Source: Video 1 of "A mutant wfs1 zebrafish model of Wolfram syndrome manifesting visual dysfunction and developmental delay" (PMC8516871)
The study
The authors characterise zebrafish carrying homozygous nonsense mutations in wfs1a or wfs1b, the two fish versions of the human Wolfram syndrome gene WFS1. They compare them with wild-type (AB) fish in body form, nerve development, behaviour, eye structure, vision and fertility.

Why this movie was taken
It belongs to a motor behaviour test at about 24 h after fertilisation, when embryos, still inside the chorion (egg envelope), make spontaneous tail movements called coils. A dish of about 15 embryos was filmed for one minute without deliberate stimulation and coils were counted. Each of the three files probably shows one genotype (wild-type, wfs1a mutant or wfs1b mutant). No genotype is printed here; this is the third file, so it may be wfs1b mutant, but that is unsure. Transmitted-light stereomicroscope, greyscale, no fluorescent marker; single panel. The printed clock runs from 0 to about 58.5 s; many frames are repeats. No scale bar.

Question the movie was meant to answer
How often does each embryo move spontaneously within its chorion during the minute, and does this differ between genotypes?

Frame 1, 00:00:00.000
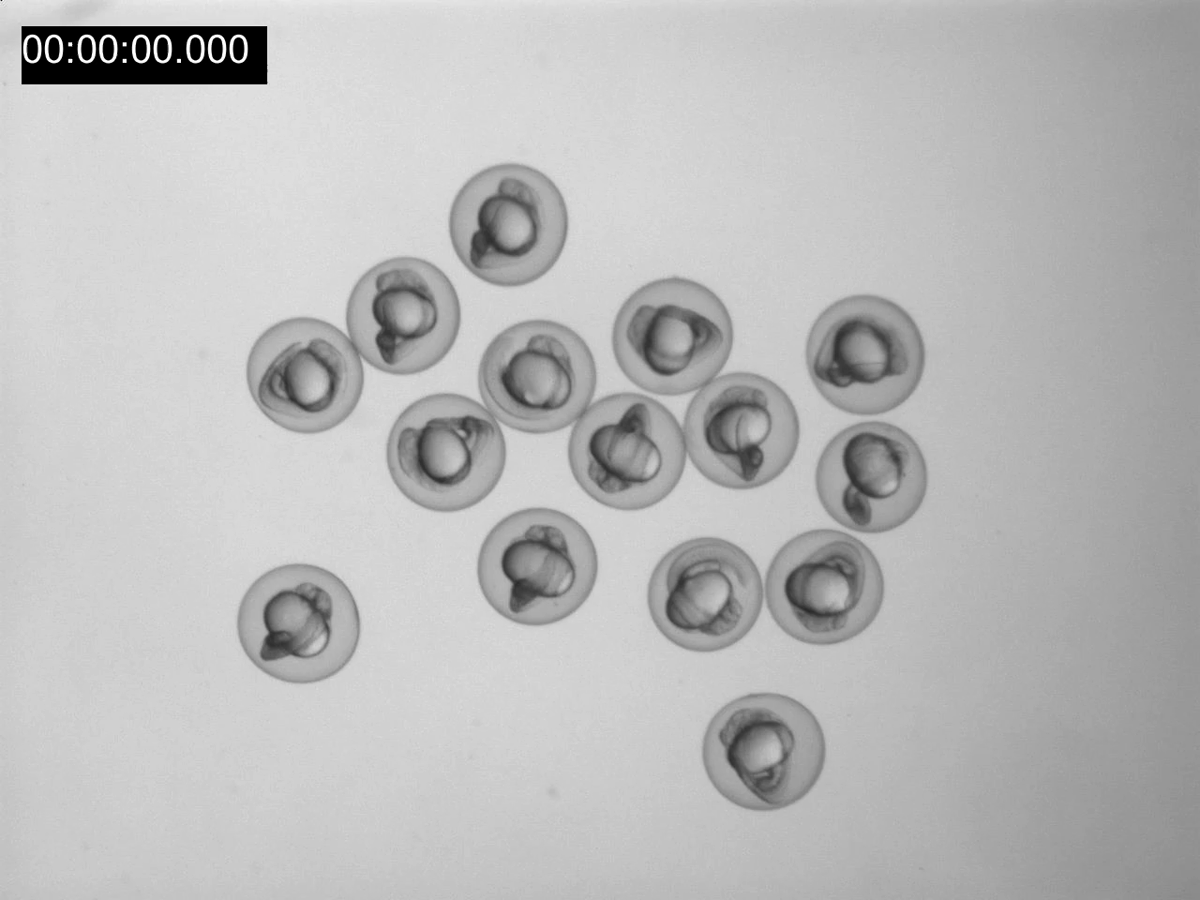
Fifteen zebrafish embryos, about a day old, each lie inside a clear chorion, with the body wrapped around the yolk that feeds it and surrounded by perivitelline fluid that leaves room to bend. In wild-type fish at this age, other work shows that the first motor circuit runs on its own: pacemaker-like interneurons in the rostral spinal cord, electrically coupled to primary motor neurons, depolarise periodically and fire the motor neurons of one side. These release acetylcholine onto the axial muscle, and the trunk coils toward that side; commissural inhibition is thought to help the sides alternate. Neither the brain nor sensory input is needed, so coil rate in an undisturbed dish reads out spinal excitability, motor axons, synapses and muscle together. Wfs1 is an ER membrane protein linked to calcium handling and stress responses, so its loss could plausibly disturb any of these steps; slower development would also change the rate.

The embryos look broadly alike in stage, with a rounded head, a large intact yolk and a tail free enough to curl, and none is grossly malformed at this magnification. The differing tail postures partly reflect how each embryo lies, so a single frame cannot separate a resting curve from a coil in progress.

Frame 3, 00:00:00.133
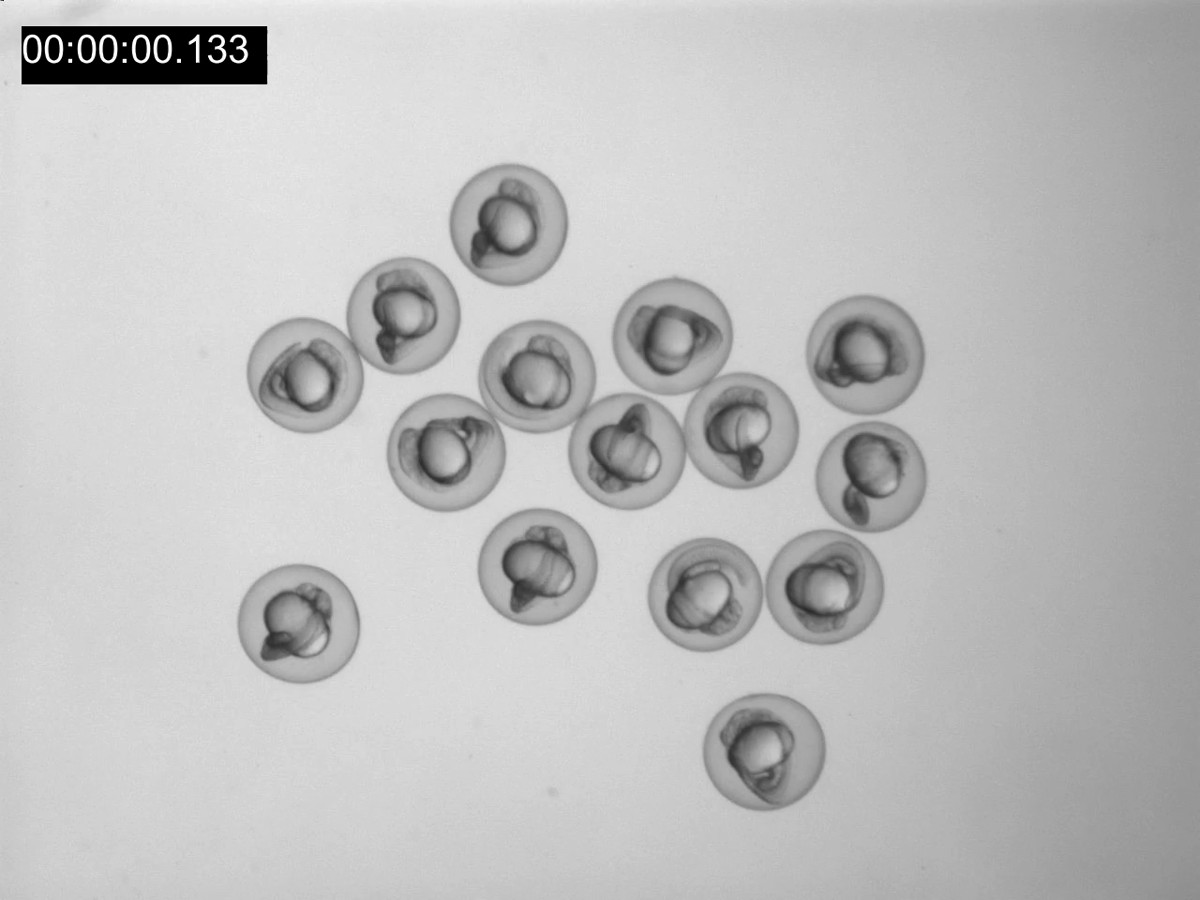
Two embryos have axial muscle that is probably relaxing, or have bodies still settling, as the recording opens. In one at the edge of the cluster, whose tail projects clear of its yolk, the tail becomes slightly narrower and straighter in outline over these 133 ms, while its yolk and chorion stay in place. In the lower central embryo, the trunk lying across the yolk slips a little. Each could be the end of a coil that began before the recording, the start of a weak contraction, or a slight roll about the long axis. The changes are too small to assign a side or to count as a full coil.

The other thirteen embryos hold their postures, so no motor burst strong enough to bend the trunk is visible in them. That is expected in so short a window: in wild-type embryos, a coil lasts from a few hundred milliseconds to about a second and is separated from the next by seconds of quiet, while the pacemaker neurons recover between bursts. The stillness therefore says nothing yet about coil rate or a Wfs1 effect.

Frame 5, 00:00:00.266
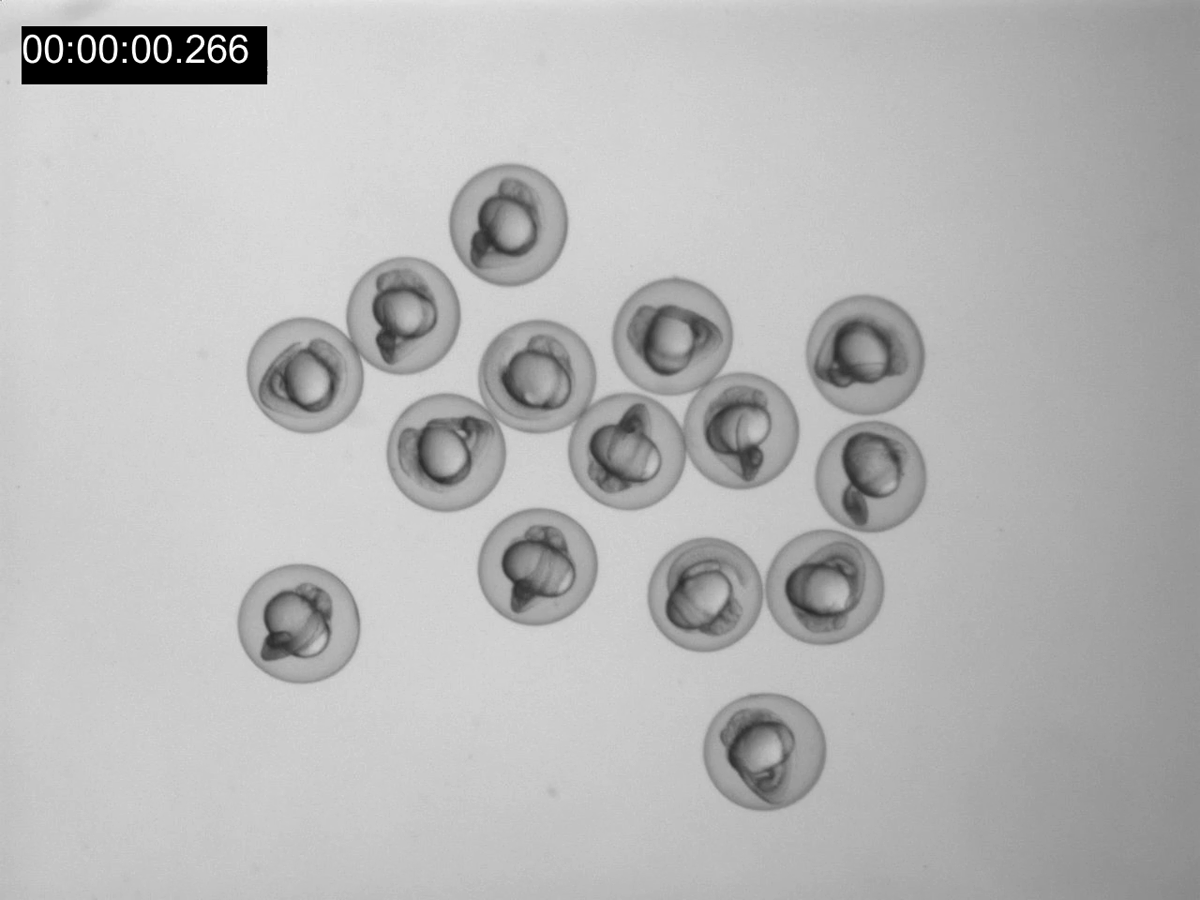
No embryo starts a coil in this interval, so the spinal motor circuits are probably between bursts, or active too weakly to bend the body. Two embryos are still moving slowly. The projecting tail at the cluster's edge goes on narrowing at about the same slow pace, and the trunk of the lower central embryo keeps slipping across its yolk; the other thirteen hold their trunk and tail postures. A coil just starting should have bent the trunk sharply over another 133 ms, because active contraction on one side is fast. Slow movement in a steady direction looks more like muscle and body settling after an earlier coil, or a passive roll.

Curved tails elsewhere, such as the one arching freely over its yolk, stay fixed, which suggests resting curvature rather than muscle caught mid-contraction. About a quarter of a second without a new burst is well within a normal gap, so it says nothing about genotype.

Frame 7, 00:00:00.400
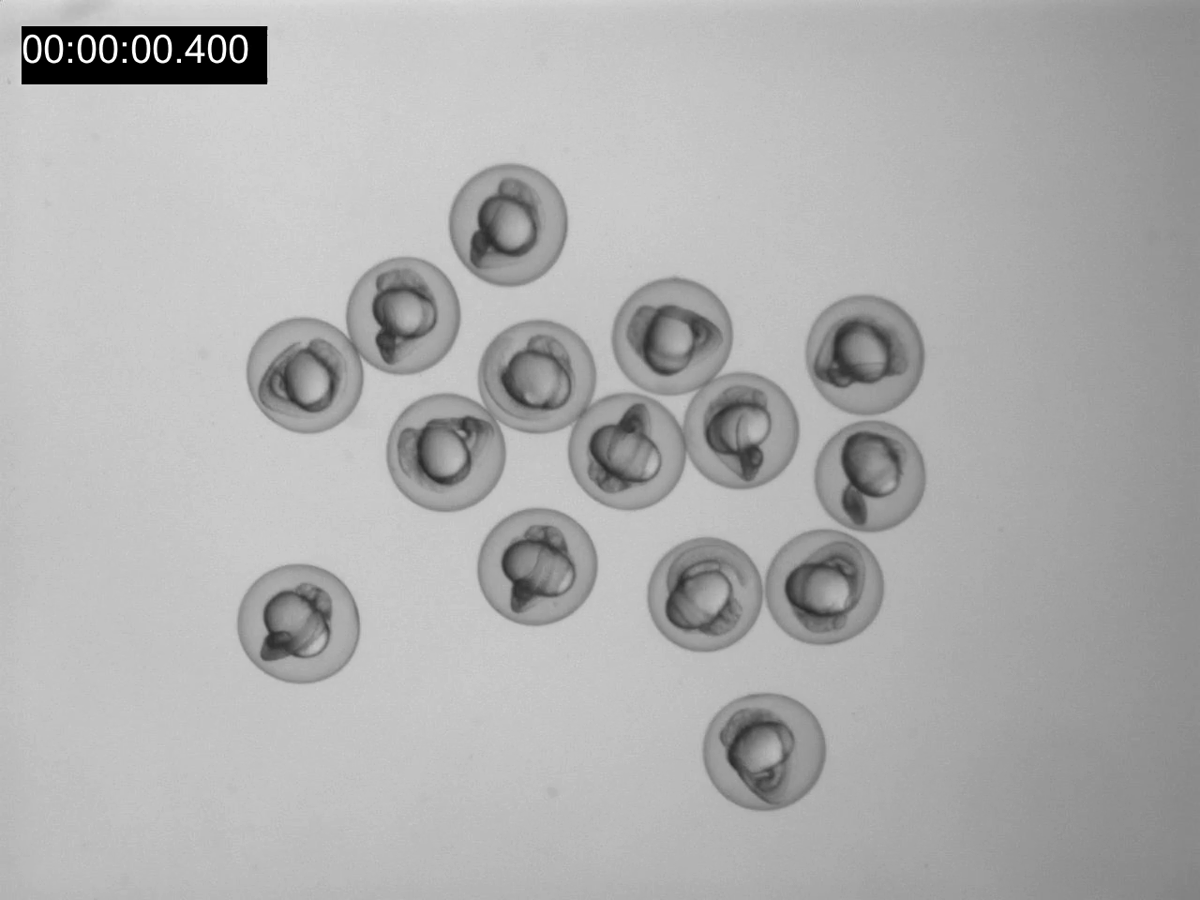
The embryos remain between coils: over another 133 ms none bends its trunk through a clear arc, so no spinal circuit has visibly driven a full one-sided contraction of axial muscle. The two embryos already moving continue in the same direction. The projecting tail at the cluster's edge narrows further, and the trunk of the lower central embryo slides further across its yolk, while both heads and chorions stay in place. Slow, one-way change sustained for 0.4 s fits axial muscle and the displaced body returning to rest after coils that began before the recording; a passive roll could look similar. A fresh burst would be expected to bend the trunk much faster.

The other thirteen show no developing bend. With 0.4 s elapsed, this quiet cannot distinguish normal pauses from reduced excitability.

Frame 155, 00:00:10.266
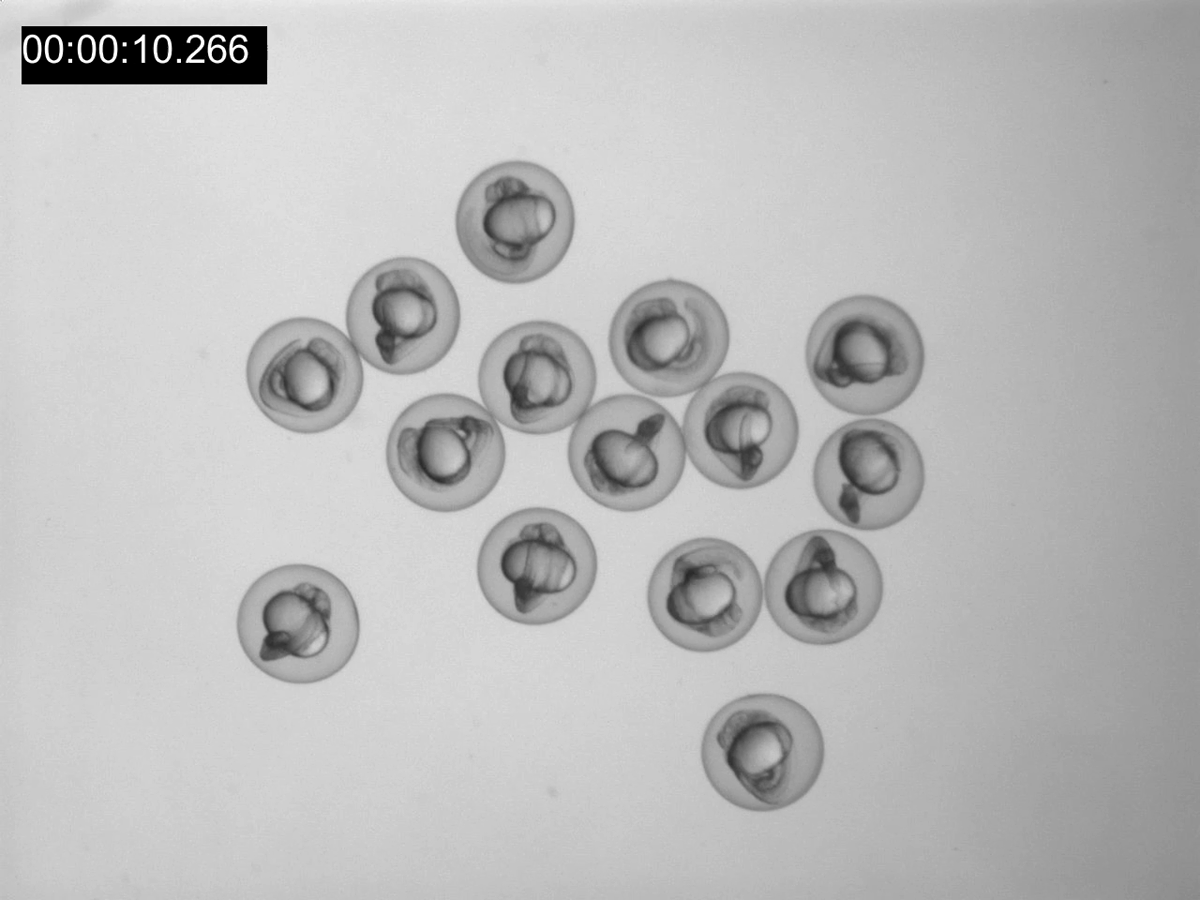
Spinal motor circuits have fired repeatedly in a few embryos during these ten seconds while the rest stay quiet. Five embryos coil, about eleven times in all. The embryo at the upper right of the cluster, one in the centre and one at the lower right each coil three times, while the top embryo and the upper one of the central group coil once. Each bend takes about a quarter of a second and the body then settles over roughly another second. The lower right embryo's tail swings out, back around the body and out again at about 4.5, 6.1 and 8.4 s, which could be alternate left and right bursts, though sides cannot be read from this view. A strong contraction pushes the body against fluid and chorion, and relaxation need not return it to the same place; the top chorion shifts just after its embryo coils near 4 s.

In the embryo whose tail arches freely over its yolk, the arch held until the final 133 ms, then flattened and darkened, probably as axial muscle began a coil. That supports the earlier reading of resting curvature.

The other nine make no further coil, although two were still settling at the start. Activity is therefore uneven between embryos of one dish, and ten seconds is too short to judge an individual's rate or a genotype effect.

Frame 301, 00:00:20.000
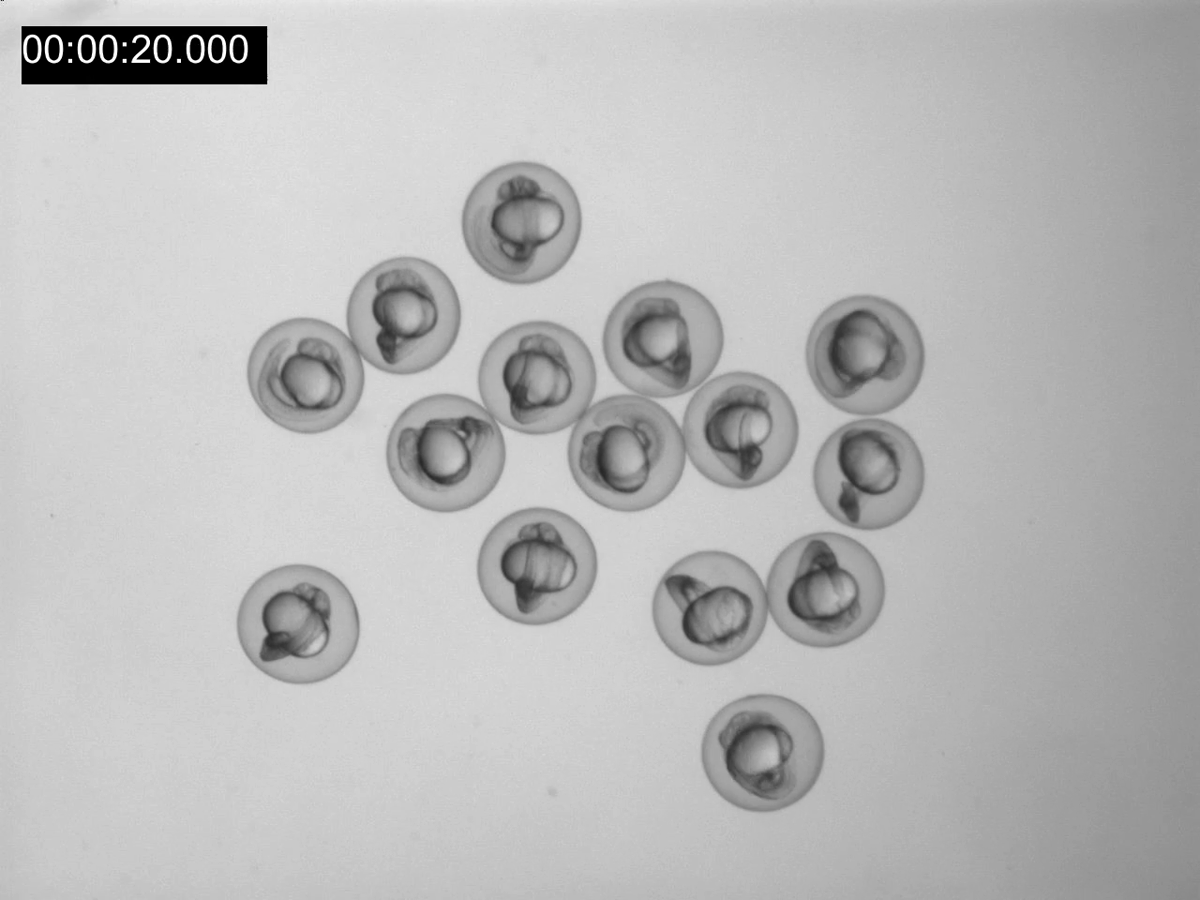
Spinal motor circuits have fired in four embryos over these ten seconds, and two more begin to coil as the interval ends. The lower right embryo that was starting a coil at 10.266 s completes it, then coils again near 12.5 and 15.1 s, its tail swinging out, back and out again. The upper central embryo coils near 14.8 s and its free tail now folds down beside its yolk; its neighbour coils near 16.3 s and its projecting tail curls back around the body; the left-edge embryo coils near 18.8 s and lies differently. The lower right chorion starts to drift only after its embryo becomes active, but keeps creeping while the embryo is still, so contraction may have set it moving and much of the rest is passive.

In the upper right embryo, the tail held its earlier posture until the last 133 ms, when it swung out of place and the body turned, an abrupt change that fits a fast one-sided burst from motor neurons to muscle. The lowest embryo's trunk also starts to shift in that step.

The other nine make no coil that can be seen, including those that had been most active earlier at the lower right edge. Repeated firing in some embryos beside silence in others shows working motor output, but not yet a rate for the dish or a genotype effect.

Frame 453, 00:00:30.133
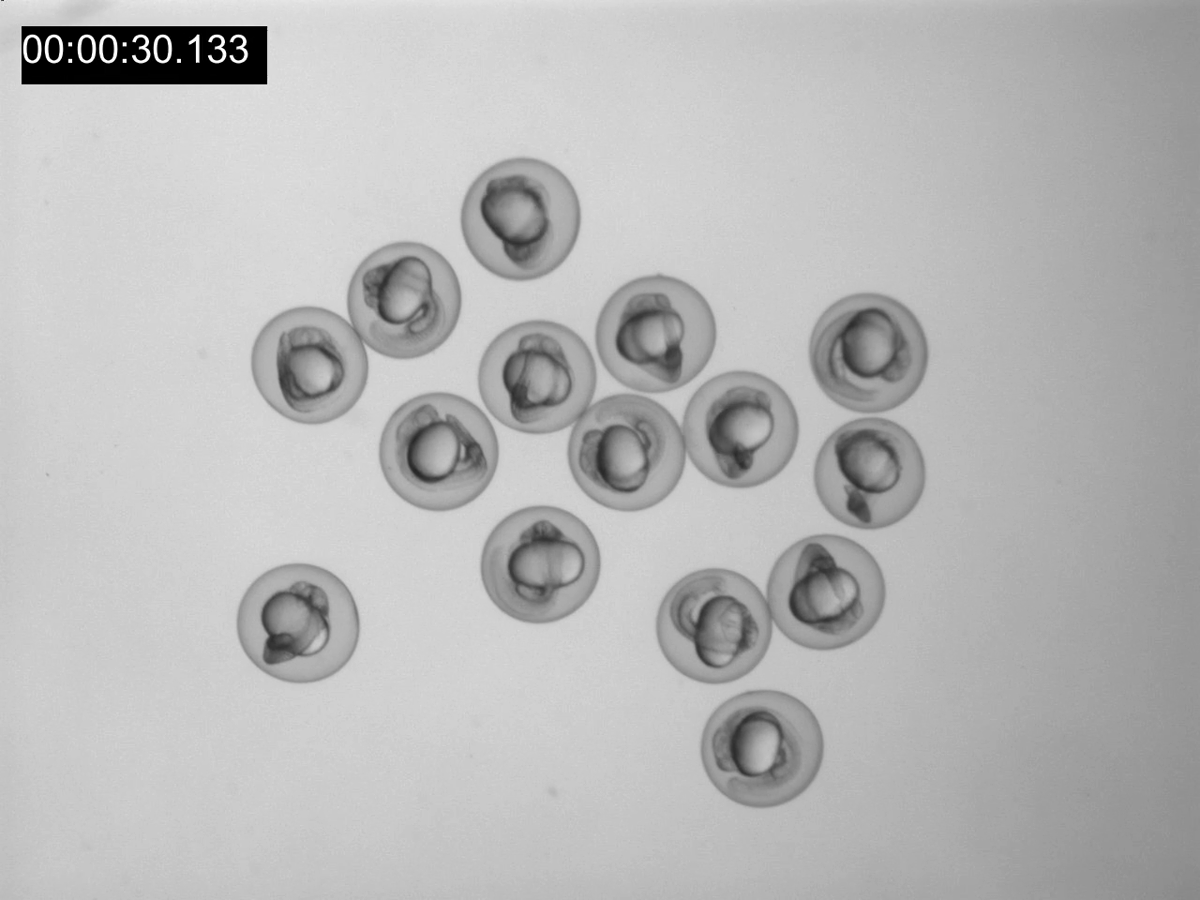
Spinal circuits fire in most of the dish in this interval: eleven of the fifteen embryos coil, so the quiet embryos of the first twenty seconds were not paralysed. The upper left, lower central, lower right, left-edge, left-central and lowest embryos end in new resting postures. The upper right embryo, caught mid-movement at 20 s, now lies quietly with its tail around its yolk, which supports a completed coil.

Other coils leave little trace. The embryo lying apart at the lower left folds its tail in near 21.5 s and recovers almost its old posture over the next few seconds. The embryo with the projecting tail at the right edge coils near 26 s, and the top embryo near 26.9 s, and both also return. Resting posture therefore undercounts motor output. The upper left embryo bends twice about 0.9 s apart, near 21.5 and 22.4 s, which resembles the double coils known at this age, in which a second burst, usually on the other side, follows the first [PMC8492062].

The top embryo's tail then swings out at 29.7 s and its body rolls within the next 133 ms, the quick bend expected from a synchronous motor neuron burst on one side. The right-central embryo makes a smaller bend at about 30 s. The four others, three in the upper and central group and one at the lower right edge, stay quiet.

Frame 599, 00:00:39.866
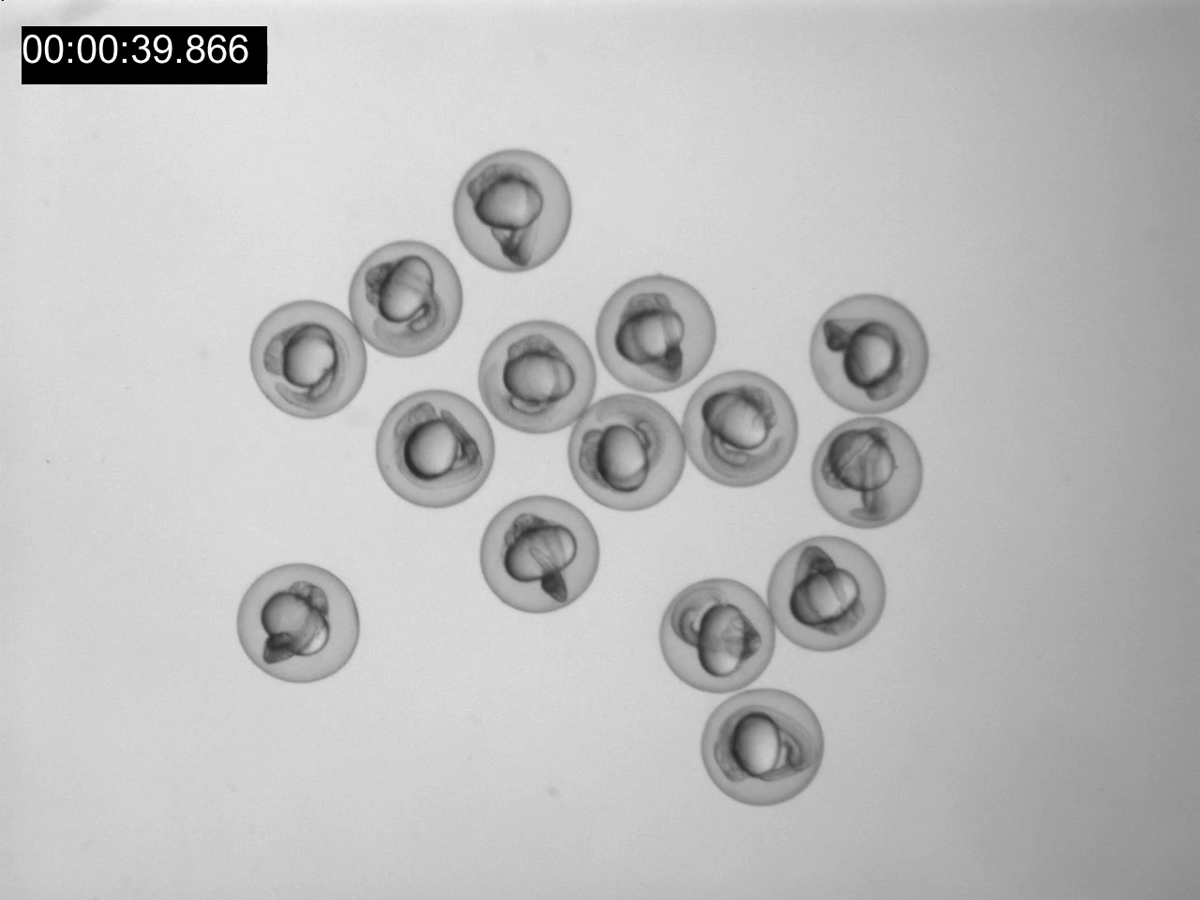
Spinal motor circuits drive coils in eight of the fifteen embryos over these ten seconds, since each bends abruptly and rests in a new posture. The top, upper right, lower central and lowest embryos, whose tails had been tucked near the yolk, now have them projecting or angled outward. The right-central embryo has done the reverse, curling its tail back around its body, and three others have rolled or refolded. The top embryo's change is the end of the movement it was making at about 30 s. Several embryos fire in quick succession: the left-edge embryo near 33.1, 35.6 and 38.4 s, the upper one of the central group near 36.1 and 37.9 s, and the one at the right edge near 35.7 and 36.8 s. Their circuits therefore recover within about one to three seconds.

All fifteen hold still for the last 0.2 s, so axial muscle appears relaxed. The seven that keep their earlier posture make no coil at all. One of them, near the lower right, has a displaced chorion, but its body stays still while the chorion drifts slowly, so that displacement is passive. Silent and repeatedly firing embryos lie side by side, so a single ten-second window cannot reveal a genotype effect.

